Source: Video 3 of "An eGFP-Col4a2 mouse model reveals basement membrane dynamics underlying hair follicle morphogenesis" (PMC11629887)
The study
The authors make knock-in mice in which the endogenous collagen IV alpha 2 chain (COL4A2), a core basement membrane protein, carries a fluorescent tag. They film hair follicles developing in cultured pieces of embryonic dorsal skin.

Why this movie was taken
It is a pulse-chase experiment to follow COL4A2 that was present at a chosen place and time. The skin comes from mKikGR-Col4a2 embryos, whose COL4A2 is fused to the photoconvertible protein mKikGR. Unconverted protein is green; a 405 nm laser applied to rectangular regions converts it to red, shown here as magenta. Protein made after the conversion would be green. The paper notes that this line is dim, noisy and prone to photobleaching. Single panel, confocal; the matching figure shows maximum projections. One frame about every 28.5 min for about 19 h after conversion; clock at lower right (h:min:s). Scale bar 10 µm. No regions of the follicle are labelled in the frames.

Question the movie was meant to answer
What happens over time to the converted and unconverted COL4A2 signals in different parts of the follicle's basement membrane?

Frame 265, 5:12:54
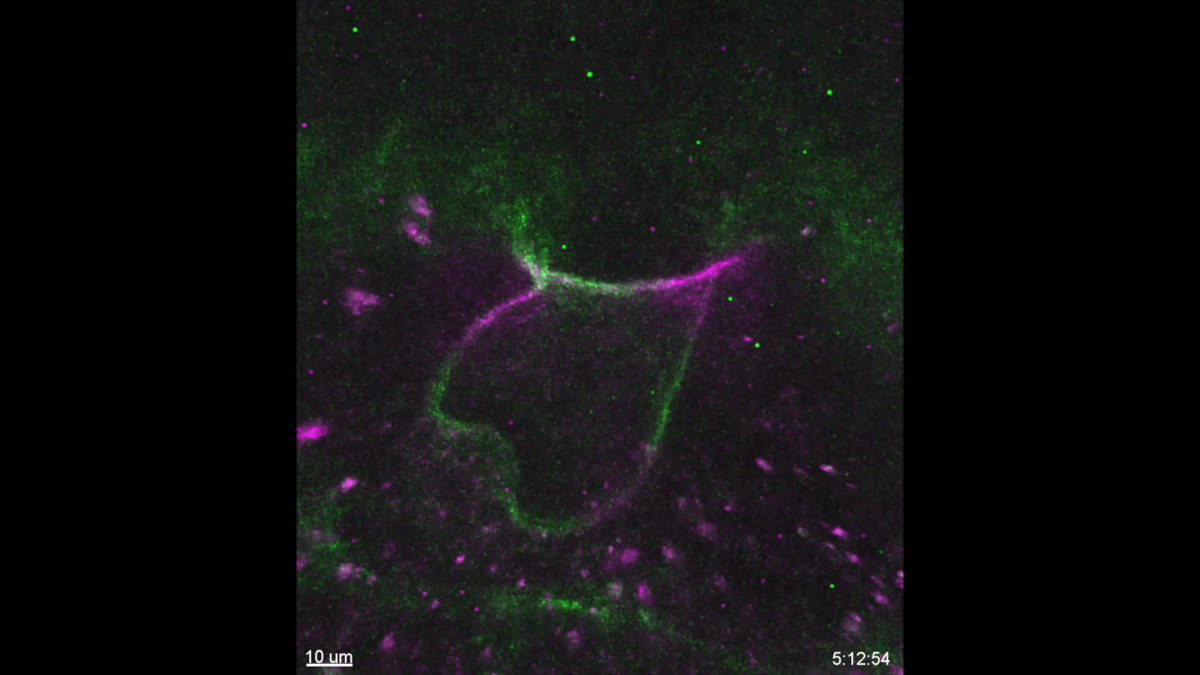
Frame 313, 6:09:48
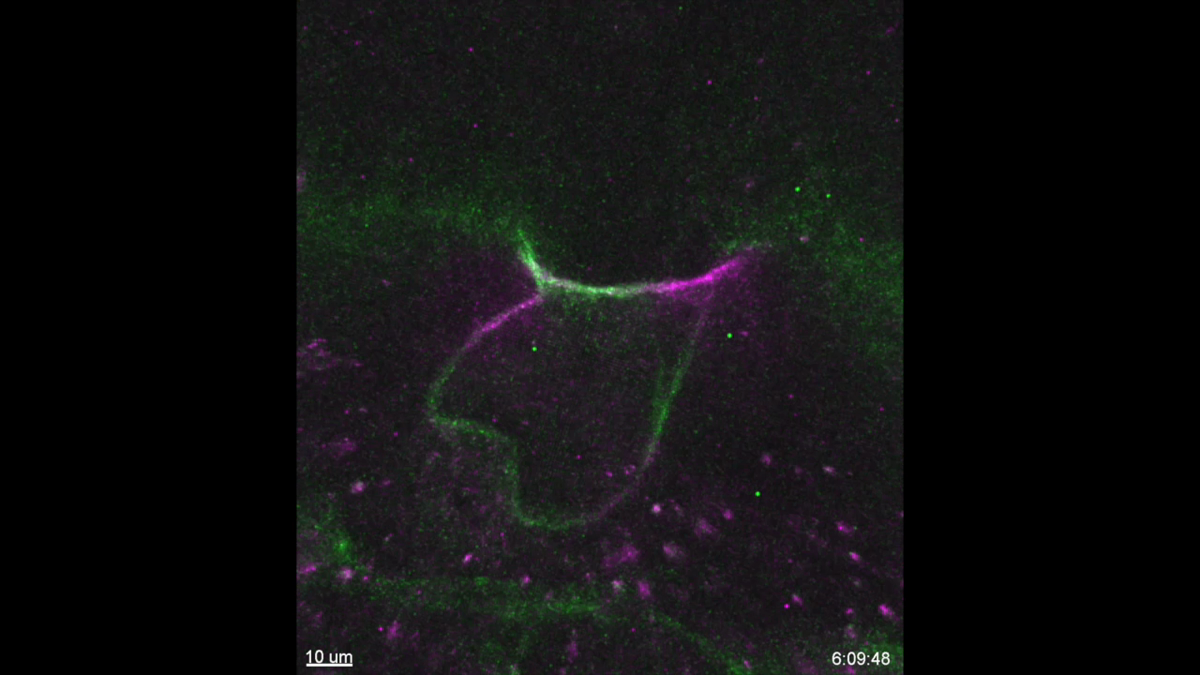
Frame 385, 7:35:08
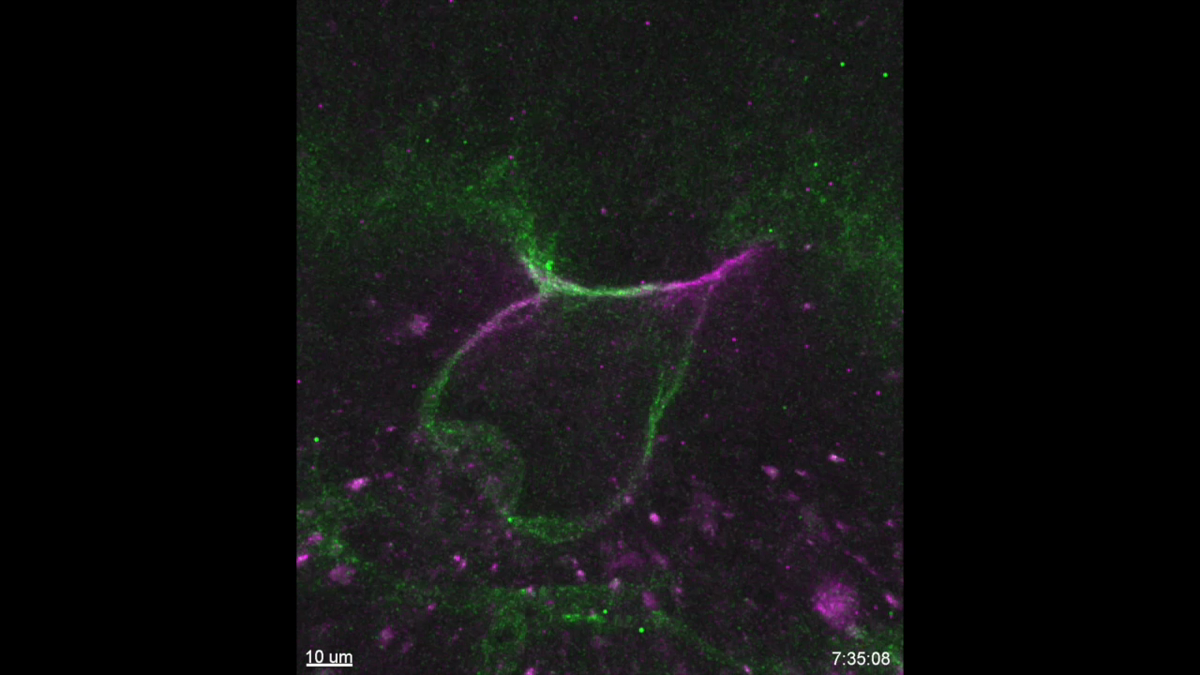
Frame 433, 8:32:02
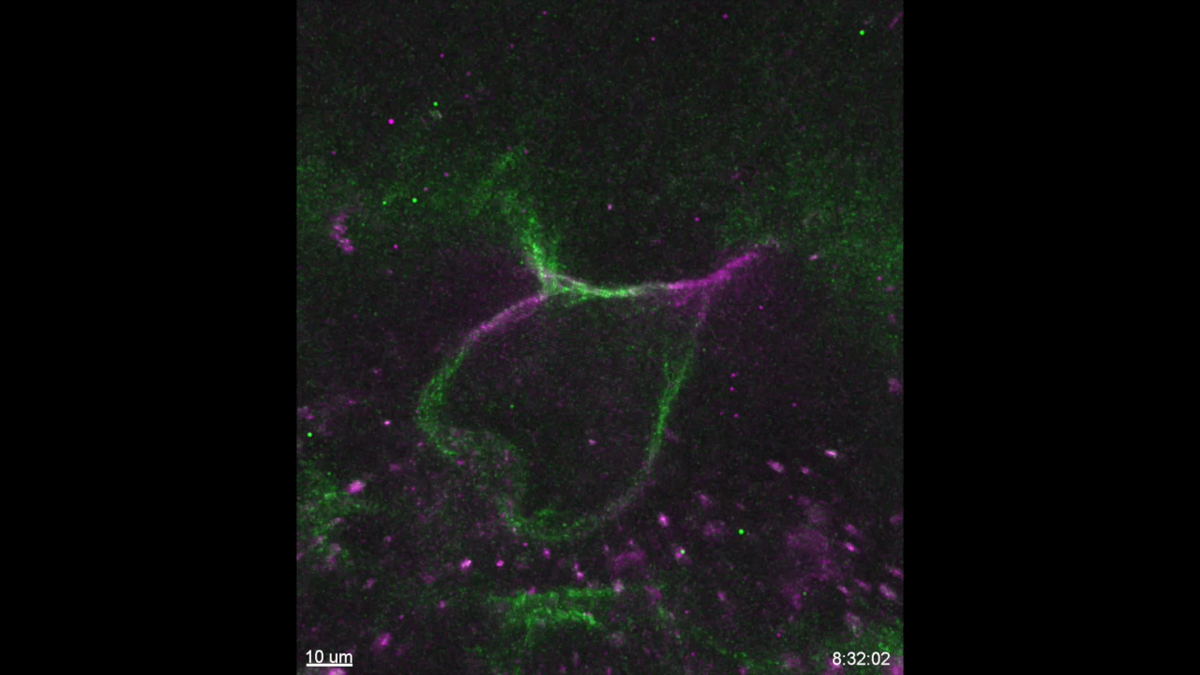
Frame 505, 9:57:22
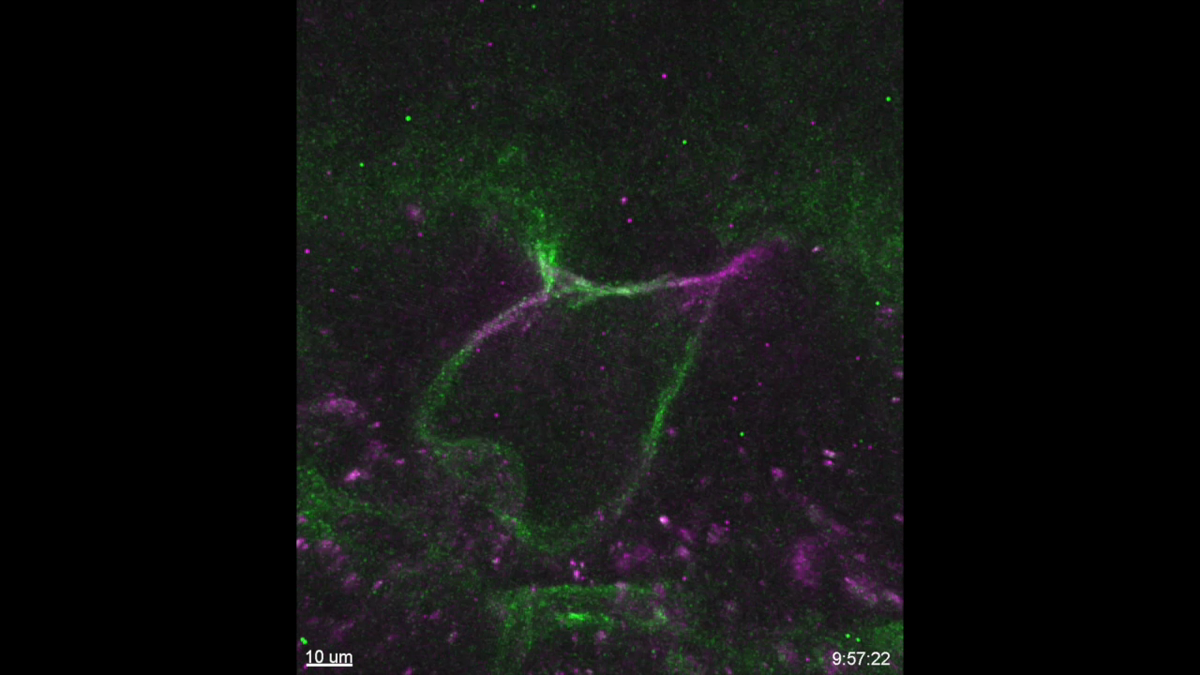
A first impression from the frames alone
Growth seems concentrated in the lower sheet while the marked upper flank keeps its length. Seen: the marked flank keeps its border and about its length while the distance from that border to the pocket rim grows severalfold more, without the membrane visibly dimming. Established: a cross-linked collagen IV sheet that only stretched should become less dense. Inference: area is gained locally in the lower sheet and supplied with new COL4A2. The marked flank also gains unconverted protein without lengthening, so addition there would be renewal or thickening rather than expansion. Addition and expansion may thus be separate processes.

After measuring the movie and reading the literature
Follicle wall lengthens near its growing tip
On one side of one growing hair follicle, the upper stretch of its collagen wrapping gains new collagen but keeps its length, while the stretch next to the follicle's base lengthens a little over two-fold; the source paper already reports that lengthening is concentrated near the tip and absent higher up.

What could not be tested comes first. The claim needs several fixed landmarks along the flank and lengths in 3D. This movie has one border and is a projection, so neither test can be run. It concerns one flank of one follicle (1 of 1), and the opposite flank speaks against a wider claim.

Within those limits the observation holds. The flank beside the pocket was traced at 18 of 41 time points. From 5.2 h to 19.0 h the marked stretch went from 25.2 to 24.4 µm, while border to rim went from 13.2 to 30.7 µm. The lower stretch exceeded its 5.2 h length at 11 of 12 later points and grew 1.39±0.18 µm per hour; the marked stretch had no significant slope by either border measure. So the growth is about two-fold rather than severalfold.

The lower stretch did not dim, but neither did it clearly brighten (slope +6.8±9.0 per hour). This speaks against pure stretching, moderately, since brightness changes with projection depth. It does not show that new collagen filled the new area.

Green rose in the marked stretch at constant length. That collagen is added there without lengthening is likely. Whether this is renewal or thickening is untested: line width did not change clearly but is limited by blur, and bleaching of red cannot be told from its removal. The authors dropped ratio measurements for similar reasons.

Several results limit the reading. The border retreated in the first five hours. The rim is a bend that could roll over the sheet, and the pocket face also lengthened, from 29.1 to 46.4 µm. On the opposite flank the converted lower block stayed near 24 µm for 10 h as its label faded, although that flank as a whole may have lengthened later, 71.8 to 79.3 µm. In Video 4, under a protease inhibitor, the flank still lengthened by 13%, mostly early.

The main pattern belongs to the source paper. Fig. 2 shows, in nine follicles, lengthening of about 30% at the tip, 15% in the lower stalk, and none or shrinkage in the upper stalk. Fig. 4 tests protease inhibition, and the discussion says replacement alone gives turnover without expansion. Figs 3, S2, S3 and S5 were also viewed. What is left as new is small: the pocket-side flank over 19 h, and two stretches in one follicle where label was replaced without lengthening.

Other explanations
1. The rim is a bend, not a fixed point, and pocket membrane becomes flank. For: the pocket deepens. Against: the pocket face also lengthens, 29.1 to 46.4 µm, so it is not being used up; new area could still arise there and roll over the rim. Not excluded; about 35% as a contributor. Growth would still be low in the follicle, but at the tip, not in the flank.
2. The border is not material: faster replacement eats the mark from below. For: absolute border 24.6 to 20.1 µm in the first 5 h; neck border on the other flank 13.2 to 7.0 µm. Against: flat after 5 h (slope +0.02±0.06 µm/h). A mark that stretched and was eaten back at equal rates would look the same and is not excluded. About 15% as main cause, 50% as early contributor.
3. Tilt in projection: for, two overlapping rim outlines early; against, steady growth across sharp frames 6.2, 10.4, 13.3 and 18.0 h; a 2.3-fold change would need about 65 degrees of initial tilt (geometry). About 10% as main cause.
4. Passive stretch without infill: predicts dimming to under half; not seen, but depth-dependent brightness makes this moderate evidence. About 10%.
5. Display or bleaching: cannot lengthen a path; does weaken every intensity claim.

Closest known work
PMC11629887 (the source; opened): same organ, protein and spatial pattern, with renewed landmarks in nine follicles. It stresses that turnover and expansion are coupled across regions. Left as new: only the flank beside the pocket in one follicle, over 19 h, and label replacement in two stretches that did not lengthen.
PMC10557719 (mTurq2-Col4a1 mouse, preprint; opened, passages only): live embryonic skin; collagen IV mobile fraction below 15% in 10-minute FRAP, including at the follicle rim, despite growth. It gives no regional lengths in the passages read, and its time scale is minutes.
Other hits were seen as abstract openings only; I noticed none with regional expansion measured from a marked border.

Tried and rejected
A rise in lower-stretch density, which I first read from selected frames: withdrawn, 13-point slope +6.8±9.0 per h. Line width as a test of thickening: 1.56-2.44 µm marked, 1.78-2.67 lower, blur-limited. Total green gain marked against lower: dropped, because brightness varies with depth and conversion had emptied one of them. Right flank to the bottom rim: early traces detoured (80.6±17.2, 104.3±9.0 µm); the sound ones, 71.8 (10.4 h) to 79.3 µm (18.0 h), suggest some later lengthening on that side, which limits the claim of pocket-side confinement. Right-flank blocks after 10.4 h: fits unreliable (16.2 and 18.6 µm at 11.9 and 13.3 h). Old-label half-life: not calculated, bleaching unknown. Video 4 as a matched inhibitor control: rejected, different follicle and stage.

